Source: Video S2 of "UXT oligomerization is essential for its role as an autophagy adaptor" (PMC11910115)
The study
The authors use structure prediction, biochemistry, cultured cells and Xenopus tadpoles to ask how UXT assembles and whether its assembly matters for how cells handle misfolded protein aggregates.

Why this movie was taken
It illustrates the visual criteria used to score individual cells in a time-lapse assay. Human HEK293T cells express the aggregation-prone mutant SOD1(A4V), GFP-fused in the assay, and are treated with the proteasome inhibitor MG132 to mimic proteotoxic stress. The frames are greyscale and look like transmitted light; no fluorescence colour is shown. Two fields are stacked, labelled by the authors "Blebbing" (top) and "Shrinkage" (bottom). A black arrow is drawn in each panel in the last frame. There are 56 frames. No clock or scale bar is visible in the two frames checked, and the frame interval is not stated for this movie. Whether a UXT construct or control vector was co-transfected is not stated.

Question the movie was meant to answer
How do the shape, surface and attachment of individual cells change over time under this treatment, and do the two panels differ?

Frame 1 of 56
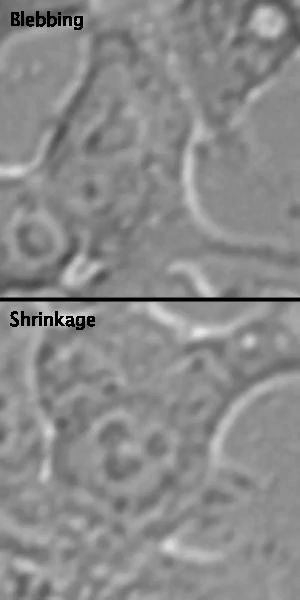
These are human HEK293T cells, an adherent line that spreads flat by pulling against the dish and its neighbours through adhesions and a contractile actin cortex. In the assay they make SOD1(A4V), an ALS-linked mutant enzyme that misfolds and clumps. Cells normally hold such proteins in check with chaperones and the proteasome; MG132 blocks the proteasome, so misfolded protein builds up. In other work, cells often gather this load into an aggresome near the nucleus, and those that cannot cope may die, commonly by apoptosis. The study asks whether UXT assembly changes that outcome, and here the readout is cell shape alone, since transmitted light does not reveal the GFP-tagged SOD1.

At this point the cells in both panels still look attached and well spread. They press against one another in a near-continuous sheet, with smooth, concave edges bordering cell-free gaps, as expected of cells under tension between anchor points. The central cell in the lower panel lies flat enough to show a large nucleus with several dark bodies, probably nucleoli, and granular cytoplasm around it. Neither central cell shows blebs or retraction, so the cortex still seems firmly coupled to the membrane. How long MG132 has been present is not stated.

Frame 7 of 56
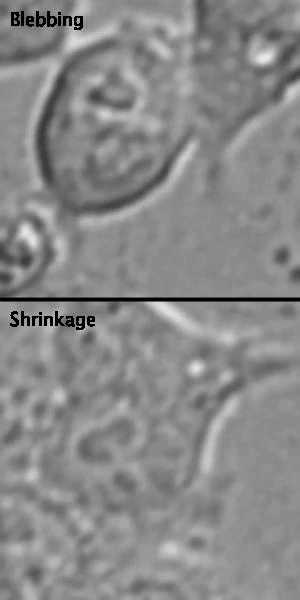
The upper cell is losing its anchorage, and its contractile cortex now pulls it inward. First a gap opens and widens along its lower contact with its neighbours, leaving a narrow bridge. That bridge gives way between frames 4 and 5, and by frame 7 the concave sides have become a smooth, convex outline. Probably actomyosin tension has outlasted the adhesions that balanced it. The stronger edge contrast suggests the cell is getting thicker, so its smaller footprint need not mean lost volume. A dark, nucleolus-like body persists, which argues against ordinary mitotic rounding. Its lower-left neighbour fares worse: pale and smooth-edged in frame 6, it is by frame 7 a compact, coarsely dark-and-bright mass inside a ragged pale fringe. So sudden and complete a change looks more like collapse of a dying cell than rounding. The central cell's free edge has no clear blebs, so retraction comes before any blebbing here.

The lower cell stays spread, with its concave edge still under tension. Its separate nucleolus-like bodies become one curved body, perhaps by fusion, though rotation or a focus change could look similar. Cells in the two fields are therefore changing at different times, and without an untreated field the cause cannot be assigned.

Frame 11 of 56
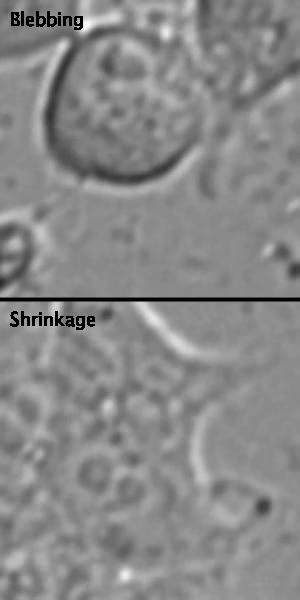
The upper cell keeps rounding as it gives up its lower anchorage. Its pointed corner pulls away from the already rounded neighbour, and by frame 9 only a thin strand with a small dark swelling joins them, fading by frame 11. This is probably a membrane tether or retraction fibre. A midbody left from an earlier division could look similar, but this cell was broadly spread before it drew back. Contact with the upper-right neighbour persists, so detachment is partial. A tiny bump appears at the retracting corner in frame 10 and is gone by frame 11, too isolated to count as sustained blebbing. The nucleolus-like body remains.

The lower cell still shows no shrinkage. Its free edge bows further inward, while a thin lobe extends beside it in frames 10 and 11, suggesting local remodelling of adhesions and protrusion. Its curved nuclear body resolves into two round ones from frame 8, so my earlier suggestion of nucleolar fusion now looks unlikely.

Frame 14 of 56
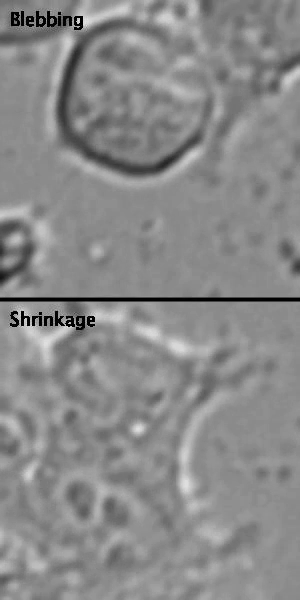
The lower field now begins to lose its spread shape. The thin lobe is withdrawn by frame 12, so that protrusion was short-lived. The upper margin then pulls inward, and by frame 13 a bright-edged corner has opened at the upper left, where it had joined its neighbours. The arm at the upper right narrows to thin, ragged extensions, probably retraction fibres left where adhesions still hold. The concave free edge also draws in modestly. Most likely, contractile tension is beginning to win over weakening anchorage, as it did earlier in the upper cell. The round nucleolus-like bodies persist. A faint oval in the upper part could be a second nucleus, so some of this retraction may belong to an overlapping neighbour.

The upper cell compacts further. The strand to its collapsed lower-left neighbour thins but stays faintly visible through frame 14, as a retraction fibre still stuck to the dish would. The border with the upper-right neighbour becomes more distinct, consistent with that contact loosening. A bright internal line appears from frame 12, perhaps the nuclear boundary or a surface fold. The outline turns slightly angular but still shows no blebs.

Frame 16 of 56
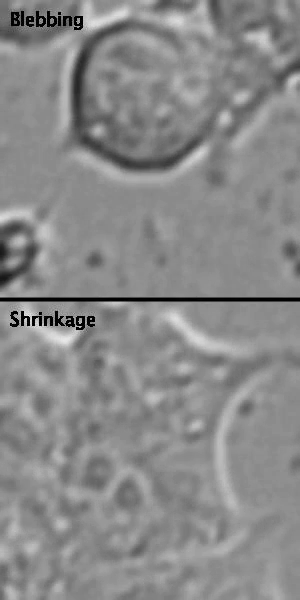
The lower cell has re-spread instead of continuing to shrink, so my reading that contraction was winning over anchorage was premature. Its free edge advances outward by frame 15 and holds as a smooth concave arc, while the ragged upper-right arm fills out into a broad extension between two taut edges. The paired nucleolus-like bodies shift the same way but less far, so movement of the whole cell or field explains only part of the advance. Probably actin-driven protrusion and new adhesions are restoring the spread shape. The bright and dark granules near the free edge change position between frames, consistent with vesicles or other organelles, but they cannot be identified as SOD1 aggregates here.

The upper cell draws its far side slightly toward its upper-right neighbour and stays compact. Their border becomes blurred rather than clearer, which weakens my suggestion that this contact was loosening. The internal bright line fades, favouring a transient fold or focus effect over a stable nuclear boundary. The exposed margin remains smooth, without blebs.

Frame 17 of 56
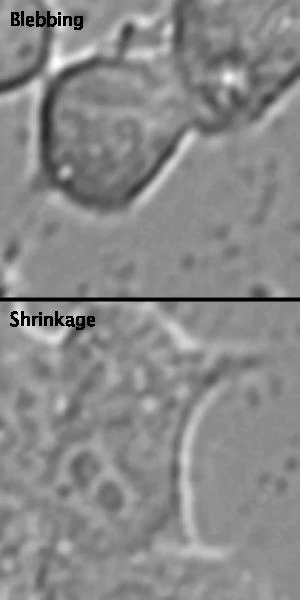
The upper-right neighbour now contracts and rounds up, so loss of spreading reaches another cell in the blebbing field. Its thin, blurred skirt draws in, leaving a convex outline with a distinct left boundary and a sharp cleft where it meets the central cell. They still touch, but this supports the earlier idea that the contact was changing, and probably tension is remodelling it. The central cell barely contracts itself: its outline, bright granule and nearby debris shift together, so most of its apparent travel is field movement. Its side facing the cleft straightens, as if pulled taut toward the remaining contact, and its margin stays bleb-free.

In the shrinkage field, the re-spreading seen by frame 15 does not last. The free edge draws inward further than the paired nucleolus-like bodies shift, and the upper-right arm narrows to a thin process. The cell probably alternates between protrusion and contraction while anchored at its corners, rather than undergoing committed shrinkage. The persistent nucleolus-like bodies give no sign of nuclear collapse.

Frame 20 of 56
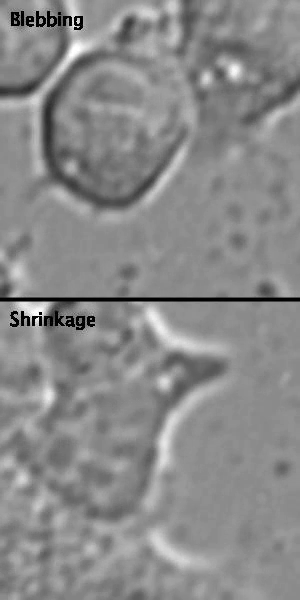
The lower cell is giving up one of its anchors. Its lower corner, continuous with the neighbour below through frame 18, is cut off by a notch in frame 19, and by frame 20 the cell has a rounded lower margin of its own. That margin draws in further than the nucleolus-like bodies shift, so field movement is not the whole cause. The upper-right arm shortens into a dense wedge, probably as cytoplasm is pulled back toward its remaining adhesion. My picture of oscillation between fixed corners therefore no longer holds, though re-spreading is still possible. The nucleolus-like bodies blur, perhaps through thickening or defocus, so nuclear state is unclear.

The upper cell rounds further, its side toward the upper-right neighbour becoming convex. That neighbour re-extends a thin skirt, so its rounding was temporary. The central cell's internal line and arc persist, weakening my transient-fold reading; a nuclear boundary or early mitotic structure is possible. A faint bump in frame 19 disappears, so there is still no sustained blebbing.

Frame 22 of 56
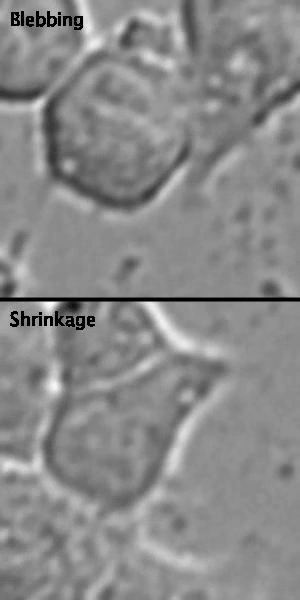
The lower cell now rounds up as a separate body, with tension apparently drawing its spread cytoplasm into a thicker mass. A border with the cell above emerges in frame 21 and sharpens by frame 22, when the left margin also becomes distinct and the lower margin turns convex. The free edge loses much of its concavity, although the upper-right corner remains anchored, so detachment is incomplete. This border supports the earlier suspicion of a second cell: some movement I assigned to the central cell's upper margin may have been its neighbour's. The separate nucleolus-like bodies are no longer clear; thickening or defocus could hide them, so this is not evidence of nuclear collapse.

In the blebbing field, the upper-right neighbour re-spreads, sending a thin process past the central cell. The central cell stays compact and bleb-free. Its internal line tilts but persists beside a dark oval and arc, perhaps reflecting nuclear rotation. MG132 can arrest mitosis in other work, but chromosomes cannot be identified here.

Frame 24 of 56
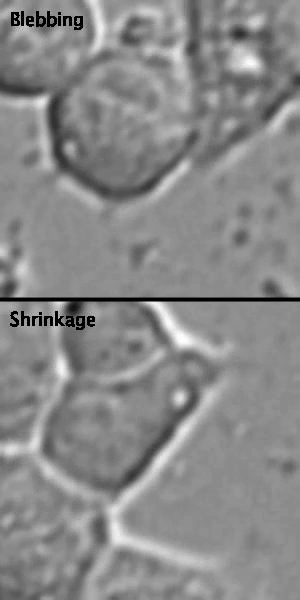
Contraction in the shrinkage field is now shared by a cluster of cells. The lower cell's free edge loses its remaining concavity and is nearly straight by frame 24, with a darker, thicker-looking margin. Its upper-right arm shortens to a small rounded knob, probably cytoplasm collapsing around the last adhesion rather than a bleb, since it forms from the existing arm. The cell above also becomes more convex, and a distinct border opens between the two neighbours below. Sharp seams now outline most cells, yet they still meet at their corners, so spreading is lost faster than cell-cell contact. A bright body beside the arm becomes more distinct, perhaps a vacuole or refractile granule. The nucleus remains too indistinct to judge.

In the blebbing field, the central cell stays round and bleb-free. Its internal line weakens by frame 24 without any division following, which leaves its identity open. A bright body enlarges in the upper-right neighbour, possibly a vacuole, though focus could contribute; that neighbour stays spread against the central cell.

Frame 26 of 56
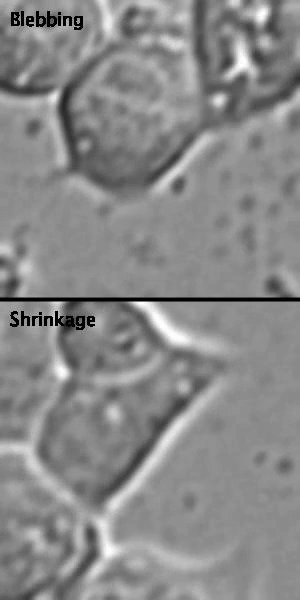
The lower cell partly re-spreads again, so the knob I read as cytoplasm collapsing around a last adhesion was not a final retreat. By frame 25 it has drawn out into a tapered corner, and the lower end also sharpens to a point against its neighbours, leaving the free edge taut between two anchors. Probably renewed adhesion and protrusion are balancing contraction. A second bright body appears centrally in frame 25 and persists, perhaps a vacuole or refractile granule. The neighbour below replaces its sharp edge with a thin, wavy margin, suggesting a lamella, while the lower-left neighbour gains a dark, thick border.

In the blebbing field, the central cell becomes angular: its left side pulls inward and straightens, a pointed corner forms below it, and the bottom margin loses contrast, perhaps by flattening onto the dish. It remains bleb-free. Its internal line is clear again, so the weakening at frame 24 was probably focus. The upper-right neighbour withdraws its thin process and thickens as its bright body becomes branched, possibly a deforming vacuole or a fold.

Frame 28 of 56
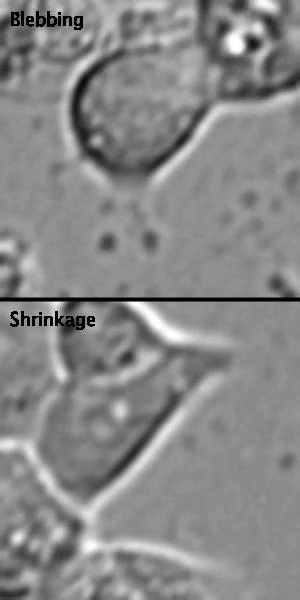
The upper central cell returns to a rounded form, so its angular shape was temporary. Its lower-left corner disappears by frame 27, and by frame 28 a smooth, dark, thick-looking margin curves around the side facing the gap, as expected if cortical tension rises after a local adhesion lets go. The opposite edge stays straight toward the upper-right neighbour, so that anchor still bears load. The cell remains bleb-free. Its upper-left neighbour fails abruptly: dark and bright granules crowd its margin in frame 27, and in frame 28 the dark convex rim is gone. What remains is a drawn-back granular mass, with a clear zone and a very faint outer line where the cell edge had been. This looks more like rupture and collapse than re-spreading, which would carry cytoplasm outward. In the upper-right neighbour, the branched bright body becomes compact beside a dark one, favouring a deforming vacuole over a fold.

The lower cell stays stretched between its two corners, with the upper-right one drawn out slightly further and no net shrinkage. The neighbour below replaces its wavy lamella with a taut, tapering edge by frame 27, suggesting that it too has gained an anchor under tension.

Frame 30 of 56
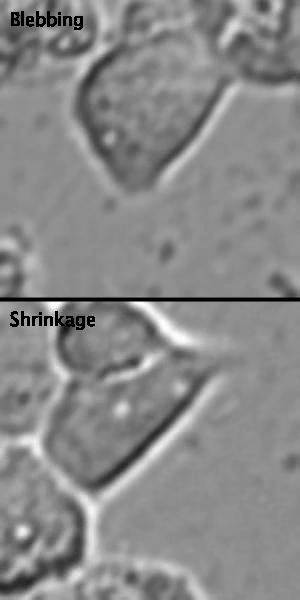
The upper cell is spreading again toward the gap. A broad, blunt lobe grows from its lower end in frame 29, and by frame 30 the dark lower margin has opened into it, turning the round cell into a kite shape. The lobe is grey, flat-looking and continuous with taut flanks, so it is probably an actin-driven protrusion rather than a bleb, which would be expected to swell as a rounded bulge. A faint patch already lay there in frame 28, so I overstated the loss of that adhesion. A small dark-rimmed body with bright inclusions now stands out in the collapsed upper-left neighbour, perhaps a condensed nucleus. The upper-right neighbour's bright body branches again, reopening the possibility of a fold.

The lower cell's slight displacement mostly matches the field, and it remains stretched with no net shrinkage, though its upper-right tip thins. Its neighbours change around it: the cell above gains a darker, sharper border and the lower-left neighbour becomes more convex. The cell below loses its tapering anchor and bows outward as a smooth dome in frame 29, then drops within one interval to a smaller, coarsely dark mass inside a pale fringe. Such a step looks like collapse, probably death, rather than graded contraction.

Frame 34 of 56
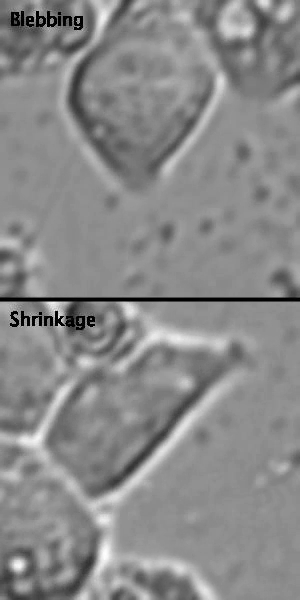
The cell above the central cell in the shrinkage field now gives up its spread shape. Its tapered corner toward the free edge withdraws by frame 32, and by frame 33 it is nearly spherical with a thick, dark rim, as expected when cortical tension outruns adhesion. In frame 34 that sphere nearly halves in width to a ringed body with pale bands around it. Mitotic rounding would not be expected to do this, so sudden collapse is the better reading, though lifting out of focus could add to it. The central cell does the opposite, broadening alongside it and pushing its upper-right corner outward to a small dark tip. It still shows no net shrinkage. The lower-left neighbour flattens, then partly regains a convex border, whereas the collapsed cell below keeps the same internal pattern, as expected if its cytoskeleton has stopped working.

In the blebbing field, the central cell keeps its blunt lower lobe, supporting an adherent protrusion rather than a bleb. By frame 34 its right corner draws back and rounds beside a clearer cleft, so its anchorage to the upper-right neighbour is loosening. A small irregularity on the left flank in frame 33 smooths out, so sustained blebbing has not begun.

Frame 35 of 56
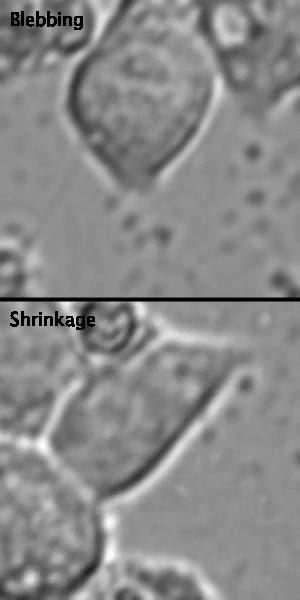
The lower cell stays spread between its neighbours and its far corner, but that corner now thins into a pale sheet, probably a flat lamella. The dark tip I placed there at frame 34 is gone, and a similar dark round body lies just off the free edge. It has moved further than the general field shift, so the tip may have been loose debris or a shed fragment rather than part of the cell's anchor. A dark granule becomes distinct beside the bright body, though its contents cannot be identified. The rounded cell above stays compact, so its rounding has not reversed, and the curved internal bands still do not reveal chromosomes.

In the blebbing field, the central cell's right flank bows outward slightly while its blunt lower lobe holds, suggesting modest rounding without full detachment. The upper-right neighbour sends a thin skirt into the gap, another short-range re-spreading. An oval outline around the central cell's internal line is clearer, favouring a nuclear feature, though focus could contribute. No blebs appear.

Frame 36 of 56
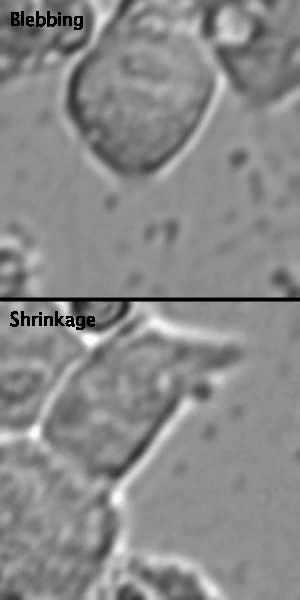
The lower cell pulls its cytoplasm back toward the body while its far tip stays held. The free edge near that tip draws inward, and the bright granule moves the same way, much further than the opposite cell border shifts. The pale sheet I called a lamella becomes a narrow, darker arm, probably a retraction process still held by adhesion. The dark round body follows the retreating edge to the base of the arm, so it is more likely attached to the cell than loose debris. This is renewed contraction, though earlier episodes reversed. The lower-left neighbour loses its thick convex border and flattens, as expected if it is re-spreading.

In the blebbing field, the central cell withdraws its blunt lower lobe, and a continuous dark margin now rounds that end, consistent with adhesion release and cortical tension. The lobe was therefore a temporary foothold. Small irregularities on its lower-left flank are not clear blebs. The upper-right neighbour's skirt fills out into a firmer-edged extension.

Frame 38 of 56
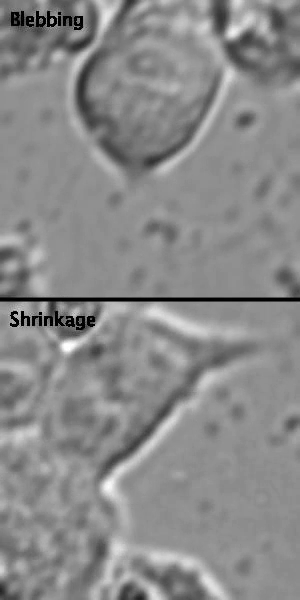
The lower cell reverses its contraction once more, so the retreat at frame 36 was not committed shrinkage. By frame 37 the base of its held arm fills in, and by frame 38 the arm tapers to a longer tip, with the free edge stretched between this tip and the lower corner. The sharp borders with its left and lower neighbours fade, consistent with these cells flattening against one another, though focus may contribute. Probably protrusion and renewed adhesion are again balancing cortical tension. The dark round body leaves the edge by frame 37 without visibly retracting into the cell, so my suggestion that it was attached is weakened. A slight step in the free edge at frame 38 is not a clear bleb.

In the blebbing field, the upper-right neighbour abruptly loses its firm-edged extension in frame 37 and becomes shorter and darkly granular, suggesting contraction and thickening. The central cell stays compact, but its lower end draws into a small grey point by frame 38, perhaps a new foothold. A small irregularity persists on its lower-left flank without swelling outward.

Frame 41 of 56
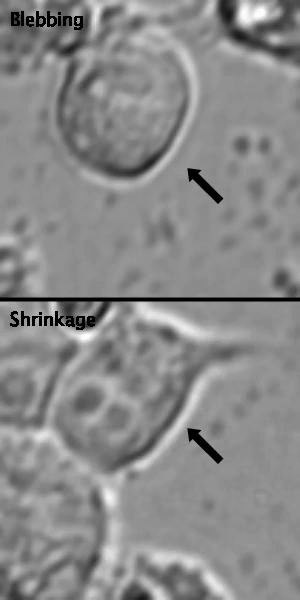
The upper cell breaks its last clear contact with the upper-right neighbour. Its lower point withdraws by frame 39, so that foothold was brief. A gap opens between the two cells in frame 40, and by frame 41 the freed flank is convex and the body has recoiled toward its upper-left attachment. Probably cortical tension now acts with little adhesion to resist it. The neighbour also rounds behind a thick, dark rim. Bright granules near the left flank look internal, perhaps vesicles; the margin remains smooth, so the authors' arrow appears before clear blebbing.

The lower cell rounds while its far arm stays held. Its taut free edge bows outward by frames 40 and 41, its lower corner blunts, and its border with the left neighbours sharpens, consistent with thickening as adhesions yield; a smaller footprint alone would not prove volume loss. The two nucleolus-like bodies return sharply in frame 39, so their earlier blurring was probably thickness or focus, and the nucleus shows no obvious collapse.

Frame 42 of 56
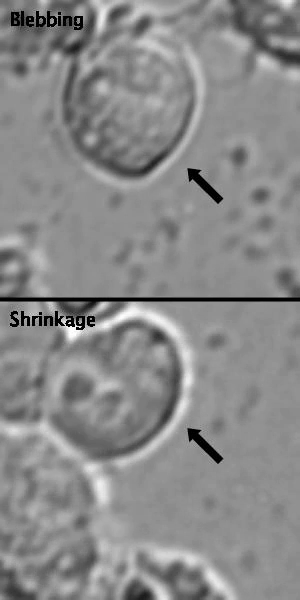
The lower cell lets go of its last long anchor and snaps into a rounded body. The arm that had held through repeated bouts of contraction and re-spreading is gone within this single interval, with no visible strand left behind. A smooth, dark, convex margin now runs around the whole free side. Such sudden recoil fits stored actomyosin tension released when the tip adhesion fails, with the arm's cytoplasm drawn into a thicker body. The smaller footprint could therefore be rounding, and true volume loss remains unproven. The nucleolus-like bodies persist, one less crisp, arguing against mitotic rounding or obvious nuclear collapse. The cell still touches its left neighbours, so it is not free. The lower-left neighbour flattens again.

In the blebbing field, the central cell stays round with granules along its left flank and no blebs. The rim of the upper-right neighbour thins, and a faint, rounded, almost clear patch fills part of the newly opened gap beside it. This could be a thin lamella re-spreading from that neighbour, but a small clear bleb would look similar.

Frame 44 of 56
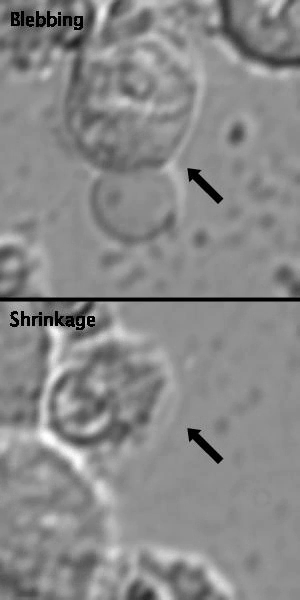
The two cells now split into the fates their labels name, each within the single interval after frame 43. The shared frame may reflect how the authors aligned the clips. In the blebbing field, the central cell inflates one large, smooth, almost granule-free balloon from its freed lower side. It is nearly two-thirds as wide as the cell and joined to it along a broad base. Probably the membrane has torn away from the cortex there and filled with cytosol, while organelles stay behind the old margin, still visible as a dark line. The cell body keeps much of its width but loses its dark rim, and a round, possibly nucleolar, body sharpens inside. A single clear bleb with a fading rim suggests failing osmotic control or lysis. This need not exclude apoptosis: MG132-treated sensory neurons shrank, blebbed and burst, and the blebbing cells stained for cleaved caspase-3 [PMC8007730].

The lower cell, still smooth in frame 43 with one nucleolus-like body clear, collapses into a smaller, ragged mass around a dark-rimmed round body, probably a condensed or newly exposed nucleus. A pale fringe remains on its free side. Its width falls by only about 15%, while its thick, smooth rim vanishes altogether. The loss of a sealed, tense surface is therefore clearer than true shrinkage, and apoptosis or rupture could cause it.

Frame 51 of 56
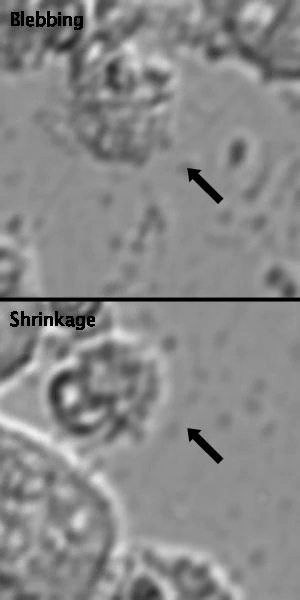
The blebbing cell completes what looks like lysis. Its balloon widens and pales through frames 45 and 46, spreading sideways more than outward as the membrane lifts up the freed flank and the granular body draws away from it. By frame 47 the balloon is gone, probably ruptured, though it may have become too faint to see. A smaller, granular remnant with no clear smooth margin stays against its upper neighbours, and its nuclear region clumps into dark and bright patches. This strengthens the case for failed membrane integrity. It does not say how death began, because apoptotic cells can also lose membrane integrity later, as secondary necrosis [PMC5752838].

The shrunken cell changes slowly after its sudden collapse. Its dark-rimmed body gains contrast, perhaps by nuclear condensation, while its ragged free side shows no re-spreading. A triangular gap opens beside it from frame 46 and widens as the two left neighbours part and round, so contact is lost after collapse. The lower-left neighbour becomes coarsely granular with bright, possibly vacuolar bodies but keeps a smooth margin, suggesting stress without lysis.

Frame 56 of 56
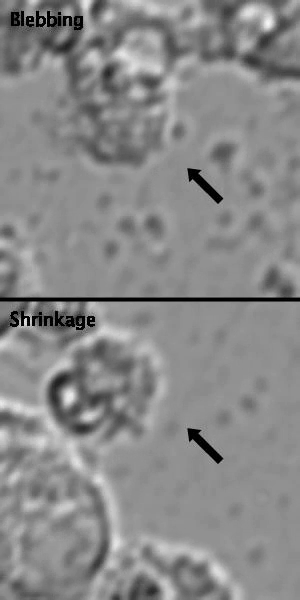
Both marked cells have now reached a stable end state, with none of the repeated retraction and re-spreading they showed earlier. In the shrunken cell, the dark-rimmed body, its bright inclusions and the crossed strands beside it keep almost the same arrangement throughout, as expected if cytoskeletal activity and organelle transport have stopped. Such stillness suggests death but does not separate apoptosis from rupture. Its lower-left neighbour stays active: bright bodies shift inside it, and from frame 53 its thick edge breaks up and flattens beside the remnant before partly re-forming, probably local protrusion by a stressed but living cell.

The lysed-looking cell keeps its granular remnant, although a pale, rounded area expands above its nuclear region. This could be a swelling vacuole or an overlapping neighbour bulging upward. The balloon does not return, favouring rupture. The panels therefore share loss of anchorage but differ at the end: one cell balloons before collapsing, while the other collapses without a visible bleb.

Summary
HEK293T cells stay spread while adhesions and protrusion resist their contractile actin cortex. Here they express aggregation-prone SOD1(A4V) with the proteasome blocked, so misfolded protein should accumulate, though neither the protein nor the actin is visible. Both central cells begin attached and well spread (frame 1).

The upper cell loses most of its lower anchorage by frame 7 and is largely rounded by frame 12, with a faint strand left behind. It then makes brief footholds, such as the lobe at frames 29–35, and leaves its upper-right neighbour at frames 40–41. At frame 44 it inflates one large, clear balloon. This is gone by frame 47, leaving a granular remnant, probably after lysis.

The lower cell alternates between retraction and re-spreading through frame 38. Its last long arm fails at frame 42, and by frame 44 it has collapsed around a dark-rimmed body. Neither marked cell re-spreads by frame 56, so both are probably dead. At least three neighbours also collapse within one or two frames and then hold a nearly fixed pattern for as long as they can be followed (frames 7, 28 and 30), while others keep moving.

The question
The movie answers the descriptive question clearly for these two cells. Both lose spread shape and attachment over many frames, then change abruptly, and the panels differ at the end. The upper cell keeps a smooth surface until it balloons (frames 44–46), then becomes a granular remnant (frame 47 onward). The lower cell collapses into a ragged mass without a visible bleb (frames 43–44), though a brief bleb between frames could be missed. Earlier rounding is not proof of shrinkage, because cells can thicken, and the final collapse narrows the cell by only about 15%. Both clips change at frame 44, perhaps because they were aligned, so the match in time means little.

It answers only partly what the two fates mean: death pathway, volume and membrane integrity are not measured. Without a control, it cannot show what MG132, SOD1 or UXT contributed.

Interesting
1. Retraction is reversible until late. The lower cell re-spreads several times (frames 15, 26, 38), and both final collapses follow loss of a major anchor by two to four frames. Detachment could trigger death or be an early sign of it. I am confident of the order, not of cause. Test many cells with actin and adhesion reporters, and vary adhesion or myosin activity.

2. Blebbing and shrinkage may be two views of one sequence. The upper cell makes one nearly granule-free balloon (frames 44–46), which suggests membrane–cortex separation and lysis. Its upper-left neighbour shows a clear zone and faint outer line as it collapses (frame 28), so a balloon lasting only a few frames could be missed. MG132-treated sensory neurons shrink, bleb and burst, and blebbing ones stain for cleaved caspase-3 [PMC8007730], so lysis could follow apoptosis. My confidence is low to moderate. Test with a cell-impermeant dye, a caspase-3 reporter, annexin V and faster imaging.

3. Bright, shape-changing bodies appear in neighbours (frames 24–30 and 51–56). They may be vacuoles. In other work, proteasome inhibitors dilated the ER when combined with a calcium-channel blocker, but bortezomib alone caused no visible vacuoles at the doses used [PMC6941136]. My confidence is low, since folds or focus could look similar. Test with ER, lysosome and SOD1–GFP imaging, with vehicle controls.

